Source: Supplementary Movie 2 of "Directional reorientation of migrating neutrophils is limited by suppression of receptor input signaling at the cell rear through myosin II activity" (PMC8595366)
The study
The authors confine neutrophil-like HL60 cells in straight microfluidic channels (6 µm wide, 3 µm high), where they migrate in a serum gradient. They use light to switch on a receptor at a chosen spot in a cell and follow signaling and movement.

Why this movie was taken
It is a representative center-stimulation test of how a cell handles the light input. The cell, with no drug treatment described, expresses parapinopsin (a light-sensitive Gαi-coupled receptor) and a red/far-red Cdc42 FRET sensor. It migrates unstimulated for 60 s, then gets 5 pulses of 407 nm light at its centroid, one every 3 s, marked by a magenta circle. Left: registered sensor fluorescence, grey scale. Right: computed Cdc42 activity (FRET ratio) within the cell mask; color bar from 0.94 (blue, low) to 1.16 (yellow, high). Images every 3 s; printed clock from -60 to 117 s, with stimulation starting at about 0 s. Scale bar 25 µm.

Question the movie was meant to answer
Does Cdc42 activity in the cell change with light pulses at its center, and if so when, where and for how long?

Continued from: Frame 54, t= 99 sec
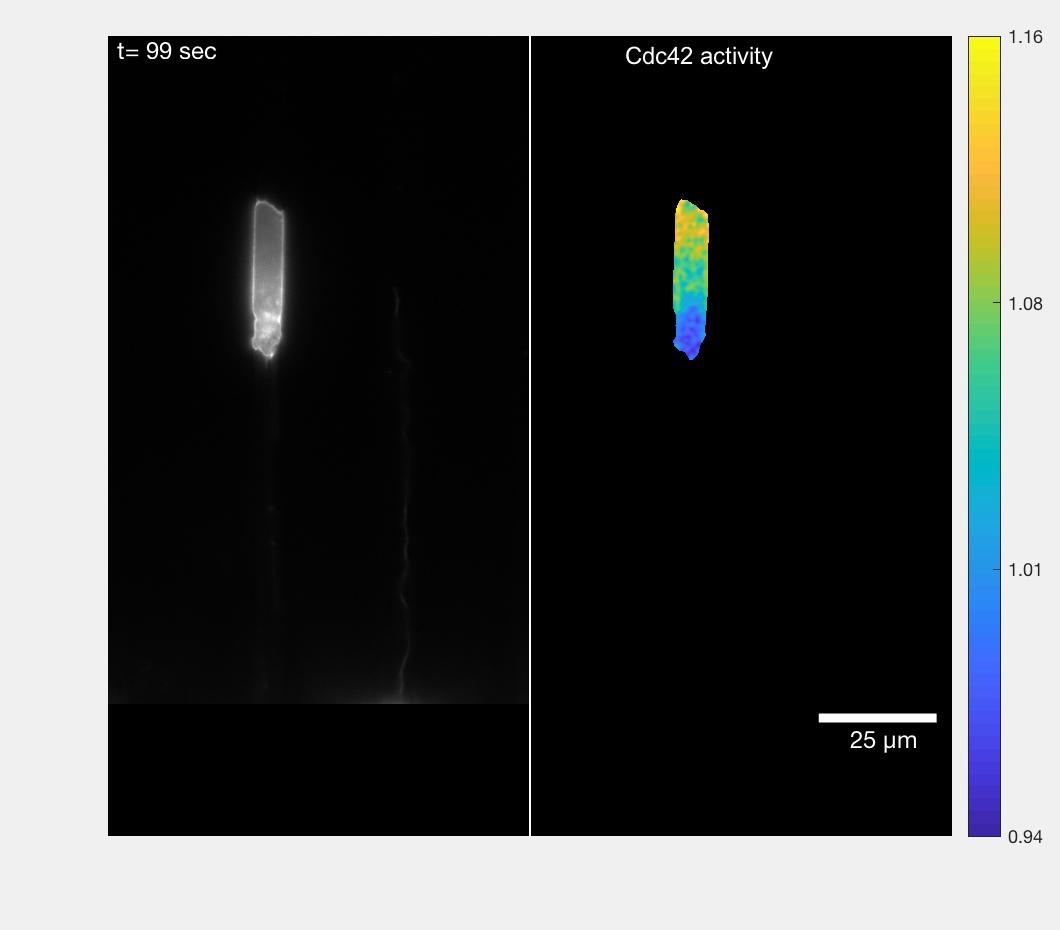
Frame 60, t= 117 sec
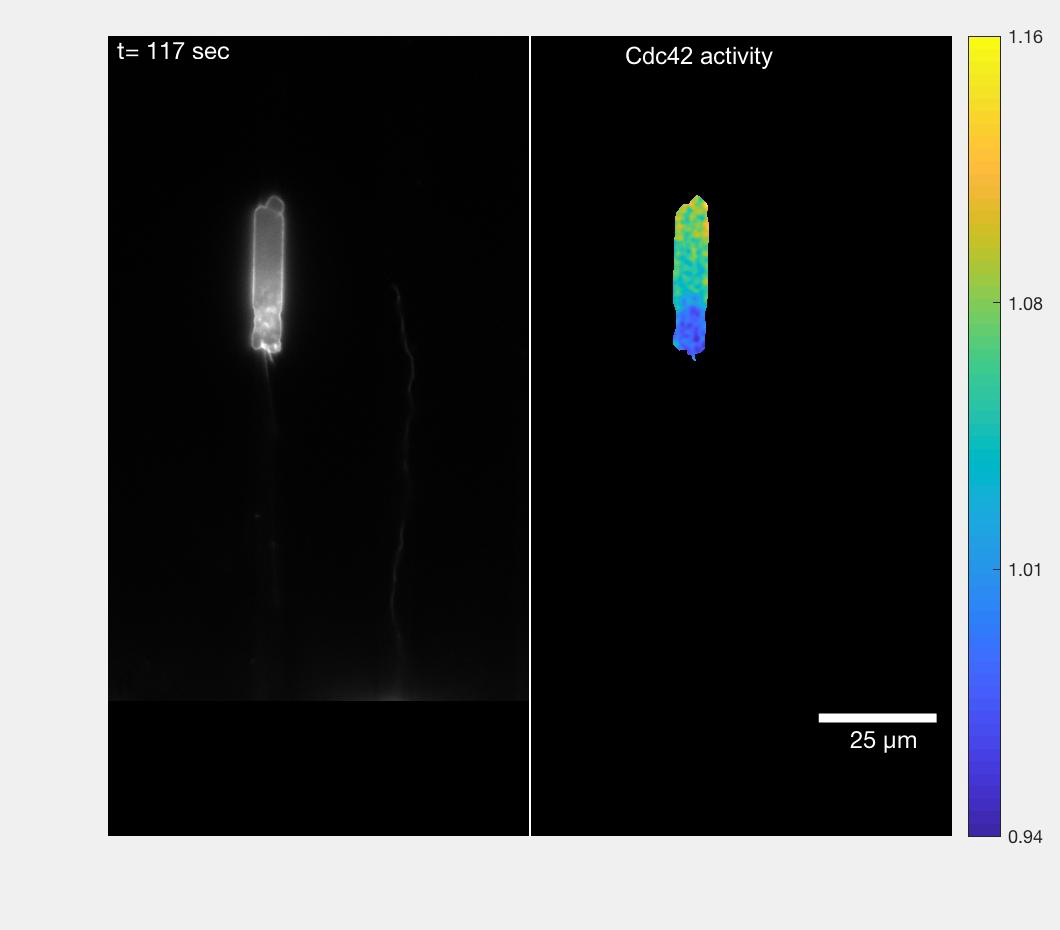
The cell ends the movie stalled, with its front less sharply organized than before the light. Its body slips back about 0.5 µm by 108 s, and what it regains afterwards comes mostly from a new bulge. The slanted face holds until 108 s, then a rounded, pale bulge about 3-4 µm wide swells at the lagging corner by 111 s and persists, leaving a notch beside it. It appears within 3 s, at 1 µm/s or more, and the former front remains as a bright line across its base. This is the third sudden lobe of this kind, and its speed and the retained edge favour a membrane bleb over actin-driven protrusion; only an actin marker would settle it.

Frontal Cdc42 activity eases slightly, from about 1.10 to 1.09 averaged over the front 9 µm, while the mid-body stays near 1.05-1.06 and the rear near or below 1.0. Polarity survives but is shallower, again alongside poor movement; bleaching may contribute to the frontal decline.

The rear extends and shortens small filaments, and a trailing strand is visible again, so the earlier one probably faded from view rather than detached.

Overall, central pulses produced a Cdc42 rise that peaked at 12-15 s, lasted roughly 30 s and spread about evenly toward front and rear from the lit spot. Migration stayed disturbed far longer, though one cell without a light control cannot prove the cause.

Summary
A confined neutrophil-like cell keeps a front-to-rear Cdc42 gradient while it crawls, and parapinopsin lets light add a brief Gαi-coupled input to it. From -60 to 0 s the cell, about 34 µm long, advanced at roughly 0.35 µm/s, its front near 1.12, mid-body near 1.01 and lobed rear below 1.0. Mid-body Cdc42 activity began to creep up at -3 to 0 s, steepened after the marked pulses and was high from the front to past the centroid by 12-15 s. It fell from 18 s, was about halfway back at 27 s and settled near 1.02-1.03 by 30-36 s; the extreme tip was lower from about 18 to 33 s.

Crawling stopped within 6-12 s of the first marked pulse, and the cell then slipped back about 1.3 µm between 24 and 39 s while its front membrane crumpled. It advanced again only weakly, in bursts up to about 90 s, partly through rounded, bleb-like lobes at the front (by 72, 84 and 111 s), then stalled. Mid-body activity rose again late, to 1.05-1.07, without new pulses. The tail stayed low throughout. Freed Gβγ acting on Cdc42 exchange factors is the probable link, but it was not imaged.

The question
Yes: Cdc42 activity changes with the central pulses. Around the centroid the ratio goes from 1.00 at -6 s to 1.025 at 0 s, 1.04 at 3 s, 1.06 at 6 s and a peak near 1.09 at 15 s, then falls to 1.04 at 27 s and 1.025 at 33 s, so the response lasts roughly 30 s. The gain is largest at the lit spot, about 0.1, and halves some 7-9 µm away toward both front and rear; the leading few µm and the tail gain almost nothing.

For this cell, the movie answers where and for how long clearly. The exact onset is less certain, because about a quarter of the rise precedes the first marked pulse. It answers why only partly, since it has no receptor-free or light control; in related cells, however, the Cdc42 response needed both light and the opsin's retinal cofactor (PMC8595684). The late mid-body rise is not clearly light-driven: another cell of this study showed a similar rise, with slowing, before any light.

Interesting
The stall and slip outlast the Cdc42 pulse. Central signaling may divert activators or actin assembly from the front, so restoring Cdc42 is not enough to restart advance. The stall is clear; its cause is uncertain. Another cell in this study kept crawling through 12 pulses at its rear, so the light alone need not stop a cell. Front-targeted pulses, receptor-free cells given 407 nm light, and an actin reporter would test this.

The tail stays below 1.0 during the response. Distance is enough to explain this, because the leading few µm, equally far from the spot, gain nothing either. A rear made less responsive by RhoA-myosin II remains possible, and with rear pulses elsewhere in this study the rear rose only after about 10 s, or little at all. Direct rear stimulation, with and without ROCK inhibition, would separate these.

After the pulses the front moves by sudden rounded lobes that leave the old edge behind them, unlike the smooth blunt face before light. Blebs are the likely reading, which would mean that contraction continued while organized protrusion had failed. The lobes are clear; their nature is a guess. Actin and myosin imaging, and unstimulated time-matched cells, would help.

